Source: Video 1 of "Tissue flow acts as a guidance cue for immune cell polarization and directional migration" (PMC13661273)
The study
The authors study how embryonic myeloid (EM) cells, the first immune cells of the embryo, move through tissue in Xenopus laevis. They cut out the anterior ventral blood island (aVBI), a piece containing ectoderm and mesoderm that includes the EM cell precursors, and culture it on a fibronectin-coated dish.

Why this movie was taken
It is part of setting up the explant culture. Three panels show one explant each, labelled by the stage of the donor embryo: stage 14-15 (left), stage 19 (middle) and stage 21 (right). Grey is transmitted light; magenta is fluorescent dextran injected into the two C1 blastomeres to label EM cells. No treatment is mentioned. The dark mass in each first frame is the explant. The printed clock runs from 0 to 1200 min over 241 frames, so about 5 min per frame. Scale bars 200 µm.

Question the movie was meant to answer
How do the explant and its magenta-labelled cells behave over time in culture, and does the timing differ with the stage of the donor embryo?

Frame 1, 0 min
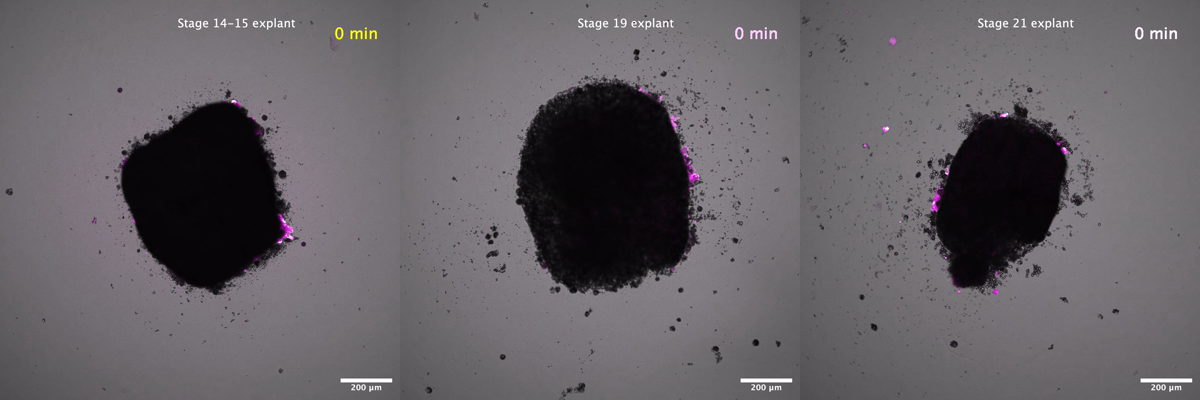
Each explant is a piece of *Xenopus* ventral tissue in which ectoderm overlies the mesoderm that gives rise to the embryo's first myeloid cells. These cells are packed with yolk, which supplies their early nutrition and probably makes the thick piece opaque in transmitted light. Dextran injected into the C1 blastomeres is too large to leave cells and passes to their descendants, so it reports lineage and not myeloid fate itself. In the embryo, EM cells leave the aVBI as individuals and disperse through tissue. Here fibronectin offers an integrin ligand on which cells can attach, spread and crawl. Comparing donors from neurula to early tailbud tests whether dispersal follows the cells' developmental age or time in culture.

At time zero, all three explants are compact, with no broad sheet spread over the fibronectin. Dextran-positive cells sit in small clusters along the margins, most clearly at one corner of the stage 14-15 explant; labelled cells deeper inside could be hidden by the opaque tissue. A few dextran-positive spots already lie away from the stage 21 explant, either early emigrants or cells dislodged in dissection; one frame cannot tell. The surrounding rounded cells and granules are probably shed cells and released yolk.

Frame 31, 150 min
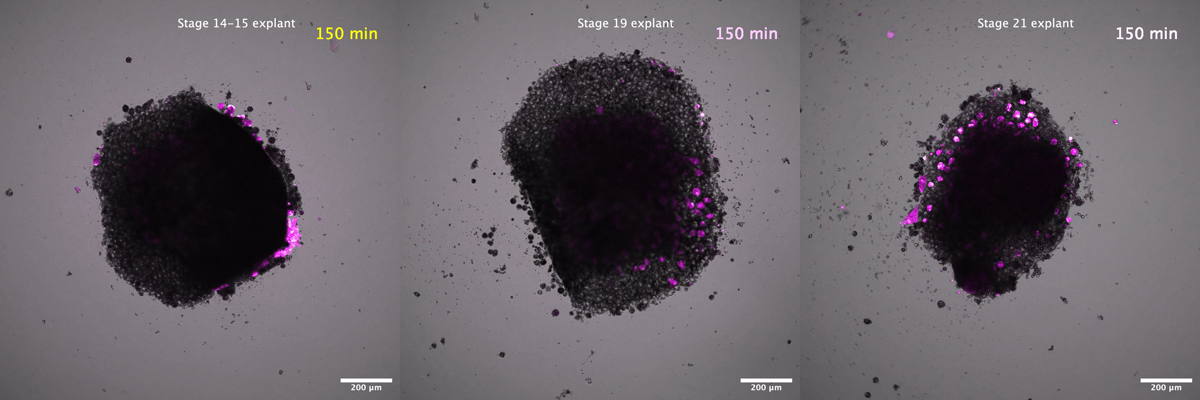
The explants are attaching to the fibronectin and flattening, as cohesive tissue rather than by releasing single cells. Their margins advance modestly and turn from opaque to a translucent, cobbled layer, as expected if yolky cells grip the substrate through integrins and the pile thins. The stage 19 explant thins within the first hour and the stage 21 explant soon after, while the stage 14-15 explant starts at about 75-100 min and only on one side; its opposite edge stays thick and smooth, perhaps where ectoderm still curls over.

Separate dextran-positive cells now appear within the thinned rims of the two older explants, whereas those of stage 14-15 remain mostly clustered at one corner. Thinning probably unmasks many of them, so more visible cells need not mean division or migration. None has clearly crawled beyond the tissue. With one explant per stage, uneven attachment could also explain the timing. Some of the outlying labelled spots at stage 21 vanish between frames, favouring loose, dislodged cells over early emigrants.

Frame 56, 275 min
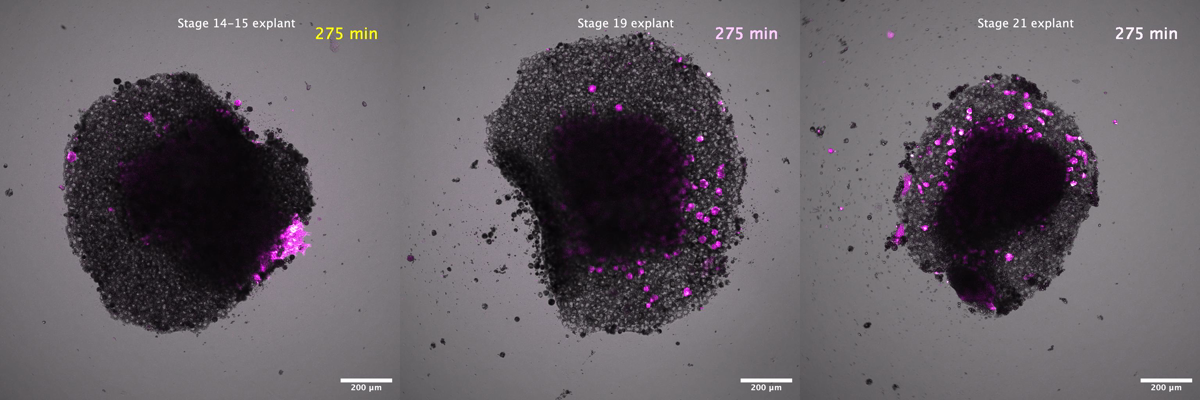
All three explants are now spreading as cohesive sheets, and the stage 14-15 tissue has made up much of its delay. Its free margin advances roughly 100 µm in about two hours, while the translucent rim widens and the opaque core shrinks. Existing cells are probably flattening, crawling on fibronectin and intercalating out of the pile; no growth in tissue mass is needed. From about 190 min its thick, smooth edge also opens, as dark, rough tissue pushes past it, so that edge was delayed rather than unable to spread. At stage 19, one side stays thick and curves inward while the rest expands, so attachment is still uneven.

Dextran-positive cells at stages 19 and 21 become more widely spaced within the rim, but remain inside the sheet. Stretching tissue could carry them apart, so this is not yet clear evidence of active migration. At stage 14-15, the main labelled cluster broadens yet stays together, and only a few cells emerge near the core, probably unmasked by thinning.

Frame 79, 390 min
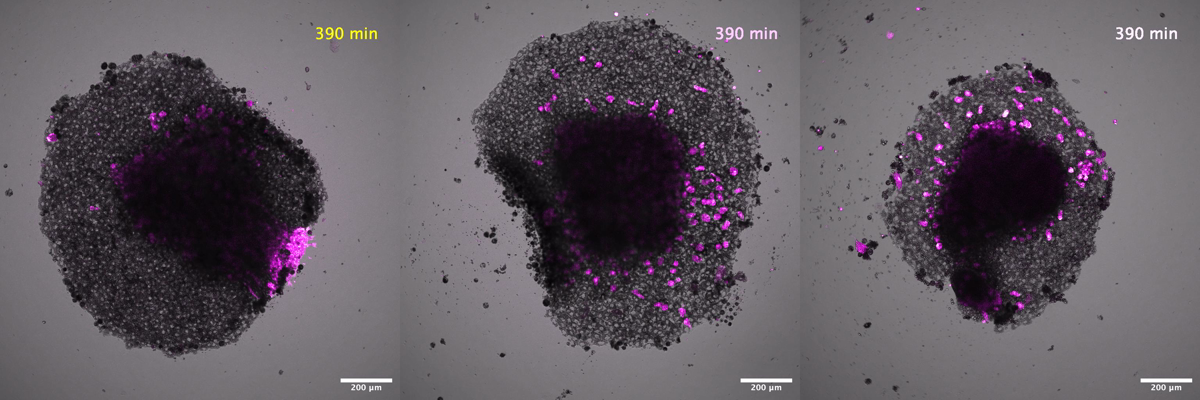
The sheets keep spreading, and labelled cells in the two older explants now probably migrate actively within them. At stages 19 and 21, dextran-positive cells change spacing and order relative to their neighbours, and several become elongated. Uniform stretching would only move them apart, so this strengthens the case for motility, perhaps as EM cells loosen contacts and polarise. At stage 19 more labelled cells enter the rim though the core hardly shrinks, which favours emergence from beneath it over simple unmasking.

The stage 14-15 sheet advances about 80-100 µm on its fastest sides, at least matching the others, yet its main labelled cluster stays packed and an isolated marginal cell rides with the edge. Spreading and labelled-cell dispersal are therefore separable, with dispersal probably depending on EM-cell maturity. Late on, a slender labelled profile beside the cluster may be a first polarised cell.

A labelled clump leaves the stage 21 margin with dark rounded cells, more likely shed tissue than individual emigration.

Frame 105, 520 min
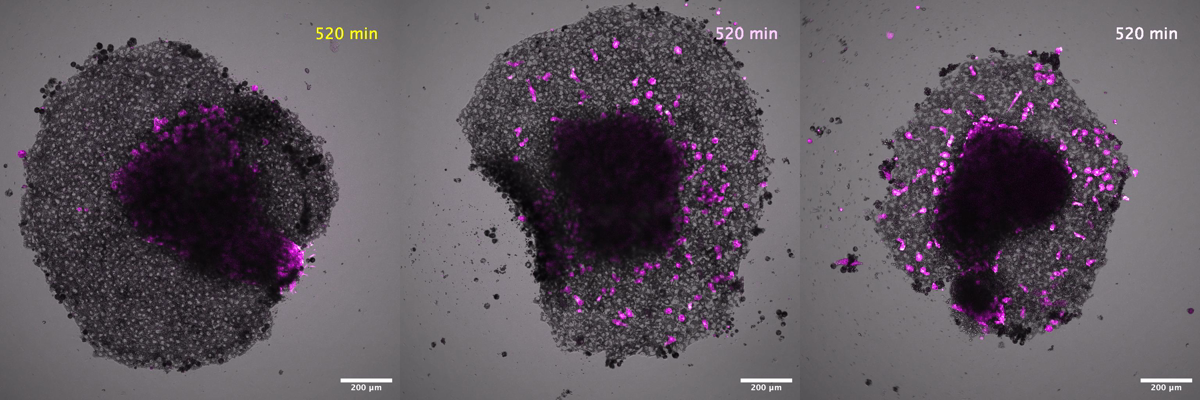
Labelled cells at stages 19 and 21 now disperse more fully, mixing through a host sheet that expands only modestly. At stage 19, the dense group beside the core loosens and labelled cells become more evenly scattered. At stage 21, the knot near one margin breaks up, elongated cells point in different directions, and some reach the sheet edge. Passive stretch would not readily produce this rearrangement, so motility is the better explanation; mutual repulsion on contact could help space the cells, but is untested here. More labelled cells also line the stage 21 core, probably emerging from beneath it.

The stage 14-15 sheet advances about 80-90 µm on its fastest sides, yet its main labelled cluster contracts toward the core while neighbouring tissue extends past it. Slender processes at its fringe change between frames without cells breaking free, so the earlier profile may have been a protrusion, not a departing cell. Rounded labelled cells appear along the opposite core margin but stay close to it. The isolated marginal cell is the exception: at about 430-440 min it steps off the sheet onto open fibronectin, then alternates between a spindle and a ball as it moves along the edge. One cell can thus attach and change shape alone while the cluster holds together, perhaps because adhesion to neighbours still dominates there; dextran cannot say whether this cell is myeloid.

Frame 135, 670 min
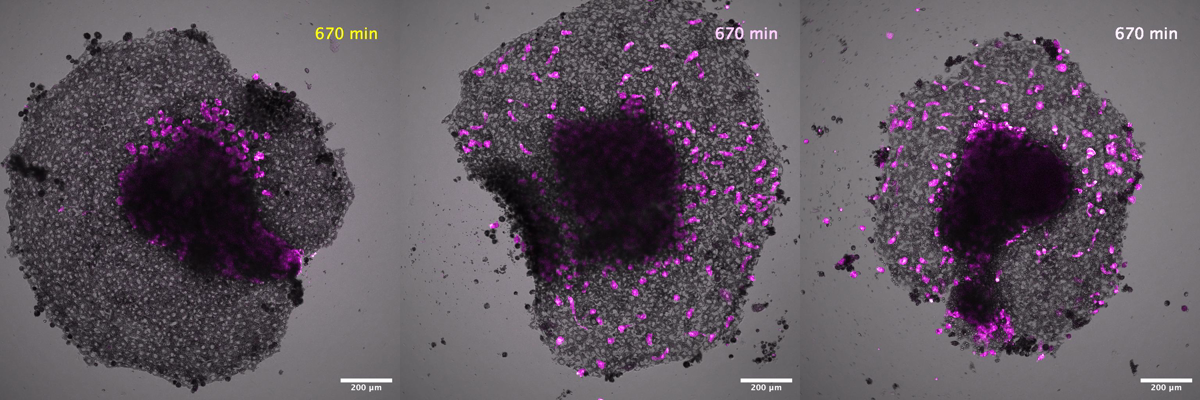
Labelled cells in the stage 14-15 explant begin to loosen from the core, hours after those at stages 19 and 21. From about 570 min, more distinct, mostly rounded cells appear along the margin away from the main corner cluster, and by 645 min one elongated cell lies beside the core. The outermost cells gain little ground, so thinning of the core may expose many of them; reduced cell-cell adhesion probably comes before sustained crawling. The corner cluster keeps its processes but releases no clear stream of cells. This lag fits a developmental clock in EM cells, although one explant per stage cannot establish it.

The stage 19 cells now occupy most of the sheet, including the previously sparse sector beside the curled edge, consistent with continued random or mutually repelling migration. At stage 21, many cells collect near the sheet edge, others fan out from the smaller dark lobe, and some leave the sheet. One slips out beside that lobe at about 555-580 min and returns to the margin by 600; another leaves at about 620 min and moves over 100 µm in half an hour. Labelled cells on the open fibronectin change shape and head in different directions, unlike drifting debris, so these cells can probably crawl on matrix without surrounding tissue. A few others may have come from the shed clump or from outside the view.

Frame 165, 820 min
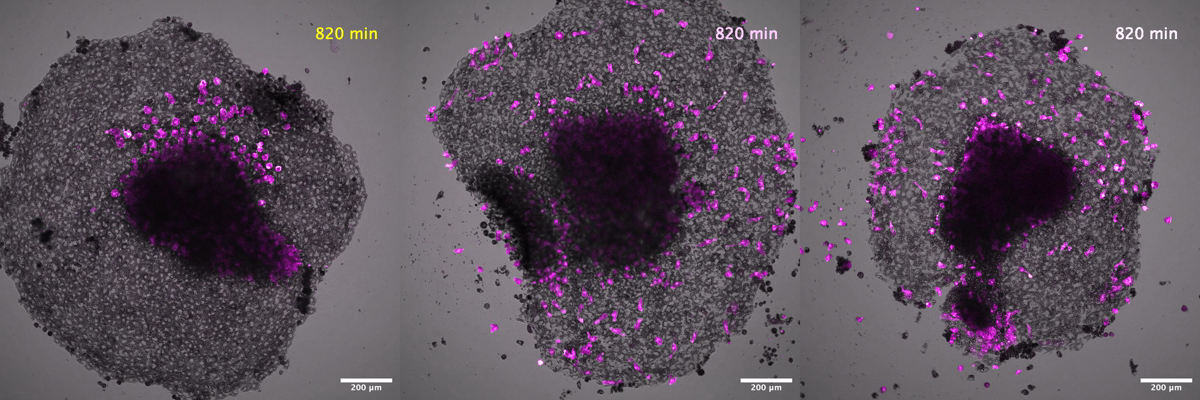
Stage 19 labelled cells now also cross the sheet margin onto open fibronectin. Near the curled edge, one cell leaves at about 715-740 min, rounds up, and lies back against the margin by about 780 min. Below it, others move out among the shed dark cells, and by about 810 min roughly six labelled cells sit clear of the sheet. Exit is therefore reversible for some cells, perhaps because cell contacts or cues favour the sheet. Inside it, cells alternate between rounded and slender, drawn-out shapes, as expected of motile cells that keep repolarising.

The stage 14-15 cells now disperse more convincingly. Their outer front moves roughly 80 µm outward, and a packed cluster becomes evenly spaced, mostly rounded cells as the core edge recedes. Thinning alone would not advance that front; weakened adhesion and mutual repulsion could contribute. The corner group instead dims and draws into the core, so local context matters besides age.

At stage 21, labelled cells crowd the periphery and emigration gathers pace: labelled objects clear of the sheet rise from about 7 to nearly 20, a few of them old static spots. The smaller sheet puts its edge closer to the core, so a shorter route as well as greater maturity could explain why its cells reached open substrate first.

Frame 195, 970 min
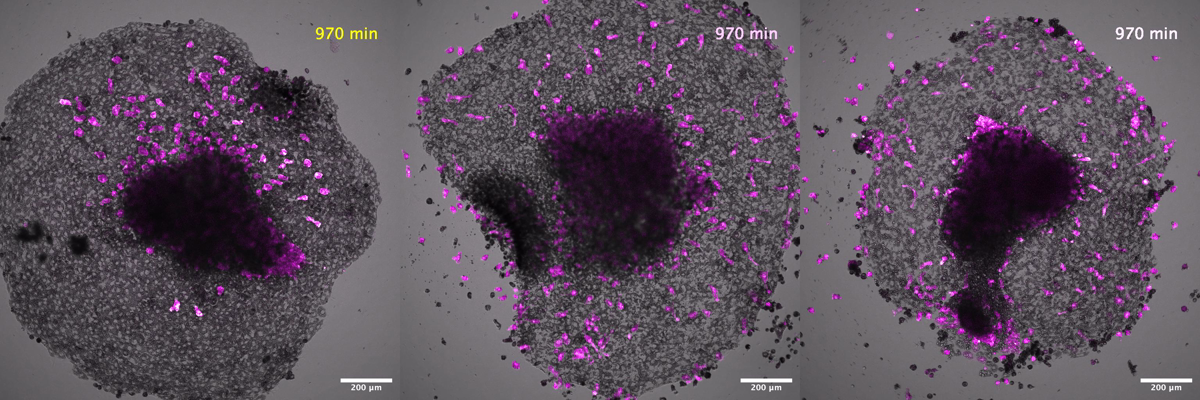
The stage 14-15 labelled cells have moved from loosening into directed-looking crawling. Mostly rounded cells become elongated from about 895 min, and those beside the core fan outward. One apparent cell travels over 100 µm in about 75 min, well ahead of the sheet's roughly 50 µm advance over the whole interval. The core edge barely recedes, so neither unmasking nor carriage by the host sheet explains this. Cells probably polarise as actin-driven protrusions take over from adhesion to neighbours, while mutual repulsion or a local cue could bias them away from the crowded core.

A few labelled cells also emerge on the opposite side of the core by about 920 min and move clear of it, but the corner cluster stays packed. Motility therefore arises cell by cell or locally.

Stage 19 and 21 cells keep rearranging within sheets that still expand slowly, and more of them lie on open fibronectin, about 10 at stage 19 and 20 at stage 21. Small clusters at the stage 19 lower end and stage 21 margin show that repulsion does not keep all cells evenly spaced.

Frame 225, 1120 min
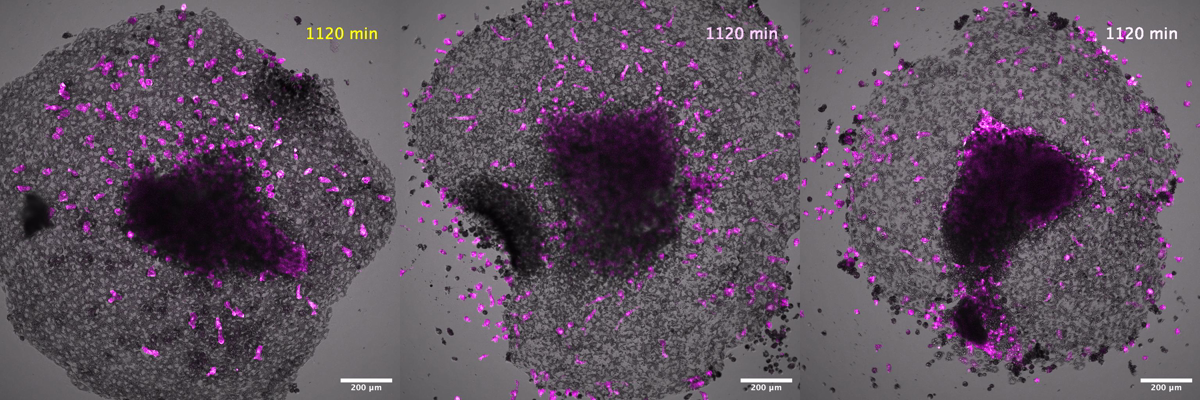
The stage 14-15 labelled cells now disperse as the older ones did hours earlier, so late onset did not mean an inability to migrate. They spread through the upper sheet, and several enter the previously empty side lobe and approach its edge, while that edge advances only about 60 µm. Their short, polarised shapes change and point in different directions, suggesting repeated repolarisation rather than one shared heading. More labelled cells appear across the core, growing from a few to a scattered group from about 1020 min. Even the corner cluster starts to release cells: one pulls away from its upper flank at about 985-1015 min, and two drawn-out cells slip from its underside between about 1035 and 1105 min. Most of the cluster stays packed, so its cells gain freedom a few at a time, perhaps as adhesion weakens at its fringe.

At stage 19, labelled cells on open fibronectin roughly double, from about 10 to nearly 20, and keep changing position outside the curled edge. Those outside are mostly rounded, whereas several inside are drawn out, perhaps because surrounding cells confine them.

Stage 21 labelled cells thin from about 160 to 130 per mm² in the mid-sheet, while the rim stays about twice as dense and more than 20 labelled objects lie beyond it. The remaining cells hardly dim, so dye dilution is an unlikely cause; outward movement fits better, though cells leaving focus could contribute.

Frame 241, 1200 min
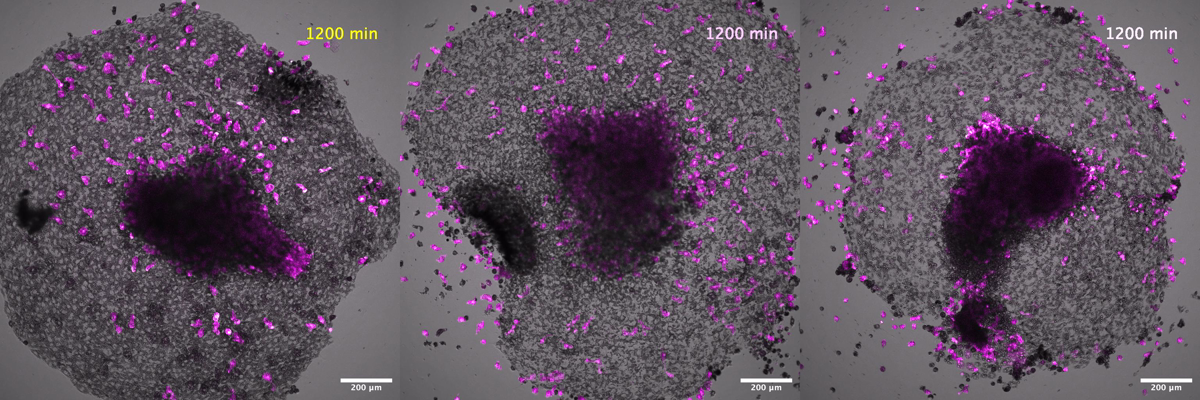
The youngest explant's labelled cells now begin to leave its sheet. From about 1125-1130 min a stage 14-15 cell steps off the margin beside the dark patch of the upper edge, stretches out and rounds up by turns on open fibronectin, and by 1180-1200 min two or three are out. Late-maturing cells thus gain the same ability to crawl without surrounding tissue. Because the sheet edge advances only about 10 µm in this time, the cells' own crawling carries them out.

Others gather. In the side lobe, several cells draw in around a small dark patch, and another loose group forms in the sheet below the core. A local attractant, debris or transient adhesion could hold them, but the groups are small and could partly be chance crossings of motile cells. The lobe's tip passes out of view, so exits there cannot be judged. Most of the corner cluster remains packed.

The stage 19 emigrants continue changing shape and position, with nearly 20 on open fibronectin, while those inside stay dispersed. At stage 21 labelled cells remain along the core and rim, and those beyond the margin rise from about 23 to 35, so emigration is still going on.

Overall, spreading starts within hours in all three, but sustained dispersal begins roughly 8 h later in the youngest explant. That fits a maturation clock, though replicates and the culture temperature would be needed to test it.

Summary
Attachment to fibronectin lets the ventral explants thin and spread as cohesive sheets, which become the terrain for dextran-labelled, presumed EM cells. The stage 19 and 21 explants begin thinning within about the first hour, and the stage 14-15 explant at about 75-100 min. All three are spreading by 275 min, when labelled cells mostly remain inside the tissue or clustered.

At stages 19 and 21, labelled cells change neighbours and elongate by about 390 min, and populate much of the sheets by 670 min. They then cross the margin onto open fibronectin, from about 560 min at stage 21 and 730 min at stage 19; about 35 and 20 labelled objects lie outside by 1200 min. At stage 14-15, one marginal cell steps off alone at about 435 min, but the main population only loosens beside the core from about 570-670 min, advances by 820 min and crawls clearly by 895-970 min. By 1200 min these cells are widely scattered and the first few have left the sheet, while most of the corner cluster remains packed. Dispersal therefore probably requires maturation of the labelled cells, with loss of adhesion and gain of polarity, beyond a spread substrate.

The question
The movie answers the question partly. It clearly shows compact explants (0 min) becoming sheets (275 min) through which labelled cells later disperse individually. Dispersal timing differs: at 670 min, stage 19 and 21 cells are widespread while stage 14-15 cells remain near the core; by 970-1200 min the youngest explant has largely caught up inside its sheet. Its sustained crawling starts roughly 8 h later, although its sheet spreads early. Repeated exit from the sheet follows donor age: about 560 min (stage 21), 730 min (stage 19) and 1125 min (stage 14-15). The stage 21 sheet is smallest, so a shorter route may explain its lead over stage 19, and their dispersal inside the sheets does not separate clearly. In the embryo, myeloid cells are specified after stage 13 and complete colonisation by stage 23-24 (PMC13607135), so the youngest explant was cut closest to specification, which suits a developmental clock. One explant per stage, uneven attachment, differing label positions and hidden cells in the opaque core prevent a firm conclusion. Dextran also marks lineage rather than EM fate.

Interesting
1. The stage 14-15 corner cluster stays packed long after nearby labelled cells disperse, then releases a few cells one at a time from about 1000 min. It may mix non-myeloid C1 descendants with late EM cells, or be held by local adhesion. The observation is strong, the cause uncertain. Myeloid-marker and cadherin staining, or grafting the cluster into a stage 19 sheet, would test this.

2. Some dispersed stage 14-15 cells gather around a small dark patch in the side lobe by 1200 min. They could be sensing dying cells or debris, as phagocytes do, joining by transient adhesion, or meeting by chance. Confidence is low to moderate for gathering, low for cause. Death reporters, a local laser wound and higher-magnification tracking would help.

3. Labelled cells outside the stage 19 sheet mostly stay nearby, at least one returns to the margin, and they look rounder than many inside. Tissue confinement may promote elongation, while contacts or secreted cues retain cells. Confidence is moderate for shape, low for retention. Tracking isolated cells on fibronectin, in microchannels and beside unlabelled sheets would separate these effects.

